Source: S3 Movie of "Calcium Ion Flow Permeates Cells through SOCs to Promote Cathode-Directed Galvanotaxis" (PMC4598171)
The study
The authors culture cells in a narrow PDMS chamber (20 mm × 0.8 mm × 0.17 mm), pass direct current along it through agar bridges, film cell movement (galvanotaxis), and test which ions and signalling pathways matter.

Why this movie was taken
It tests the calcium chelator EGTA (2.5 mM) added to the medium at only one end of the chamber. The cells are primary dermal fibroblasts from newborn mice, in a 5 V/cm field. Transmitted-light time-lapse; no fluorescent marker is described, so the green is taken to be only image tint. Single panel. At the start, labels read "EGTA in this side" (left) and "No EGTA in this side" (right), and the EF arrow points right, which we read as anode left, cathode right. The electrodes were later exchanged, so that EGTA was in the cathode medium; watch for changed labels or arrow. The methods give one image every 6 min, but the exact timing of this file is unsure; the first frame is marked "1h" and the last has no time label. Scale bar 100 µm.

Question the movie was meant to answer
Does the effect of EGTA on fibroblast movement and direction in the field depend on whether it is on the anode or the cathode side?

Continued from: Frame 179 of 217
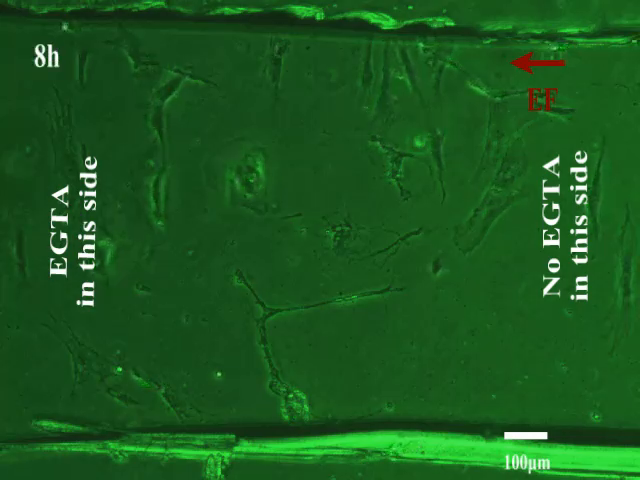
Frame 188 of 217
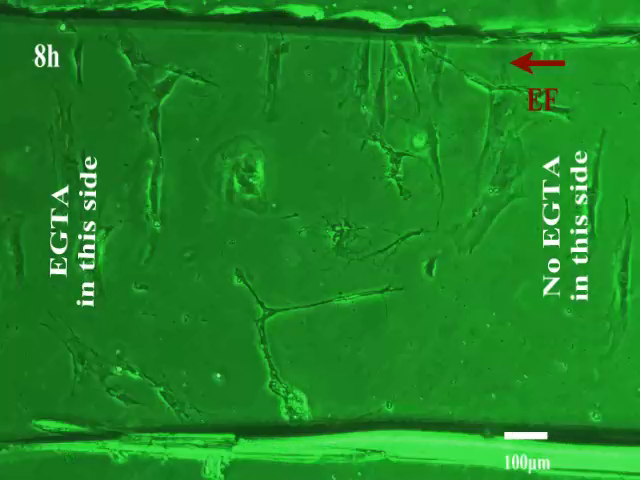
The fibroblasts make small cathodal gains while holding most anchorages. The cell near the EGTA label slides on beneath the printed label, its visible trailing edge moving about 20–25 µm, and a tapered process stretches back toward mid-chamber as its rear. The small cell toward the EGTA-free end creeps another 15 µm or so the same way. Both keep the direction they have held since the reversal took effect, one toward each end of the view.

The broad, flat cell at the EGTA-free end keeps its blunt, spread end; it looks tapered only while the picture is soft, and the brighter final view shows it still wide. The granular cell's wide, thin lamella reappears in the same way, so neither cell has lost adhesion.

The end-to-end cells and the Y-shaped cell keep their anchorages. Continued movement toward cathode-side EGTA gives no evidence for a cathode-specific block.

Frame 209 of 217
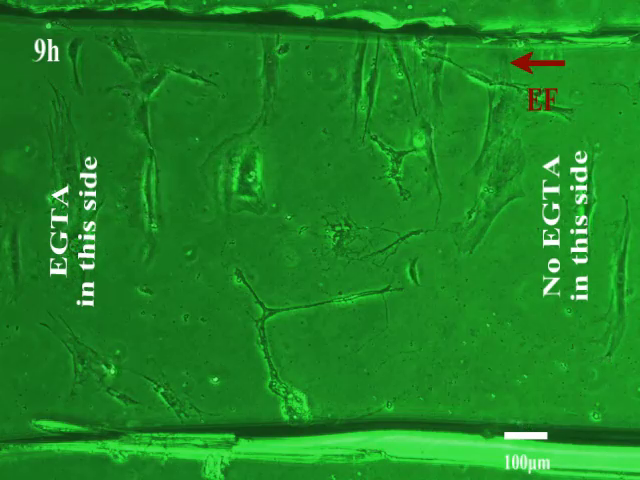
Cell shape is being reset across the field axis and by contact between cells, while the slow cathodal drift goes on. The granular fibroblast, whose lamella had been rounded, gradually draws it into a peak that meets a process descending from a cell at the upper wall, and its centre elongates across the field without travelling. Tension through this contact probably reshapes the lamella, though adhesion and simple overlap look alike here.

Among the end-to-end cells, the wall-side part pushes out a ragged process, roughly 50 µm long and pointing toward the cathode, around mid-interval. It persists, and the bodies follow by about 10–20 µm. The cell near the EGTA label keeps travelling: its round nucleus now shows between the lines of the printed label, with its rear process shortening behind it. Toward the EGTA-free end, the small cell creeps about 40 µm cathodally and lengthens across the field, and the elongated cell beyond it passes behind the label there. Late on, the lower-wall cells near the EGTA side lose a visible bridge between them; adhesion slippage or thinning could explain this.

Protrusion and travel toward the EGTA side argue against a complete cathode-side block. The Y-shaped cell stays anchored.

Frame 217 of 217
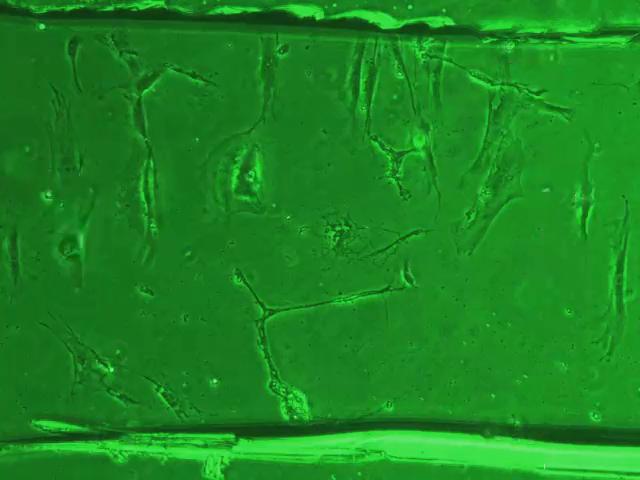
The fibroblasts end the movie still drifting slowly toward the presumed cathode. The small cell at the EGTA-free end creeps about 15 µm farther that way and now touches the long arm of the Y-shaped cell, where contact could hinder it. The end-to-end cells keep their alignment, and the granular cell keeps its wall-cell contact. With the labels gone, the spread fibroblast at the EGTA end is revealed as the cell followed beside the label all along: it crawled beneath the print, and stands about 220 µm nearer the cathode than at the switch. The elongated cell at the other end has likewise passed behind its label, about 90 µm cathodally, and now lies across the field. Missing labels do not show that the field stopped.

Cathode-side EGTA did not abolish attachment, protrusion, division or cathodal movement. After a lag of about an hour, most motile cells travelled the same way, several by 100–220 µm, without a sustained reversal. Cells had also moved 40–120 µm in the shorter first phase, partly by recoil as they contracted. The two phases therefore show no clear loss of direction with EGTA at the cathode; fixed test order, mitosis and unknown local EGTA prevent a finer comparison.

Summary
Fibroblasts crawl by actin-driven protrusion, adhesion and myosin-driven rear release, and a DC field can bias this cycle. With EGTA on the presumed anode side (labels 1–2 h, frames 1–49), many cells contracted. A broad sheet collapsed into a Y and a second large cell into bright, bleb-like lobes; a mid-chamber pair merged into a ragged mass around the switch (frames 49–50). Several others moved about 40–120 µm toward the cathode, partly by recoil of their anode sides.

The field was reversed at frame 50 (label 2 h), putting EGTA on the presumed cathode side. One cell kept its old front past 3 h, then showed a new cathode-facing front by 4 h (frames 75–76). From then on most motile cells drifted steadily to the new cathode: five covered about 90–220 µm by the end, on both sides of the view, at roughly 15–40 µm/h. Two rounded cells divided (frames 106–110 and about 127) and re-spread. Cells increasingly lay across the field (frames 163–217).

The Y and its two ragged neighbours hardly changed after the switch. They may be non-viable, so they are weak evidence about adhesion or direction.

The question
The movie answers partly. Cathode-side EGTA did not prevent cathodal migration: after a lag of about an hour, travel was consistent in direction and accumulated over about seven labelled hours. With EGTA at the anode, cells also shifted cathodally, but alongside widespread contraction and little alignment across the field. The three cells that collapsed for good did so in this phase or at the switch. If either side matters more, the movie leans toward the anode, as expected if Ca²⁺ carried from the anode supports the response, but this is a guess.

In the authors' EGTA-free movie cells also draw in during the first two hours and then align across the field while drifting along the arrow, toward the cathode. Early contraction therefore need not be an EGTA effect. The same cells met both conditions in fixed order and for unequal times, there is no EGTA-free reversal control, and local EGTA is unknown. The view covers only about 1.5 mm of the 20 mm chamber, so its two ends do not test high against low EGTA.

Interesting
1. Three mid-chamber cells collapsed between frame 1 and the switch and then hardly changed while others crawled or divided. They may have died during the anode-EGTA phase. The stillness is clear; confidence in death is moderate and in EGTA as the cause low. Viability dyes, with field-only and EGTA-only controls, would test this.

2. Cells turned across the field after about 5 h while moving along it, and both divisions separated largely that way. The EGTA-free movie shows stronger alignment sooner after field onset, and 3T3 fibroblasts at 5.5 V/cm turn over about two hours (PMC3608730). The alignment is probably a field response; its slowness here could reflect low Ca²⁺ or the reversal. Confidence is moderate for the field and low for Ca²⁺. Timing alignment with and without EGTA would separate these.

3. One fan-bearing cell kept its old front past 3 h and had a front on the other side by 4 h. Its polarity may have memory, or low Ca²⁺ may delay repolarisation. Confidence is low, from one cell. Reversals without EGTA, with Ca²⁺ and actin reporters, would separate these.

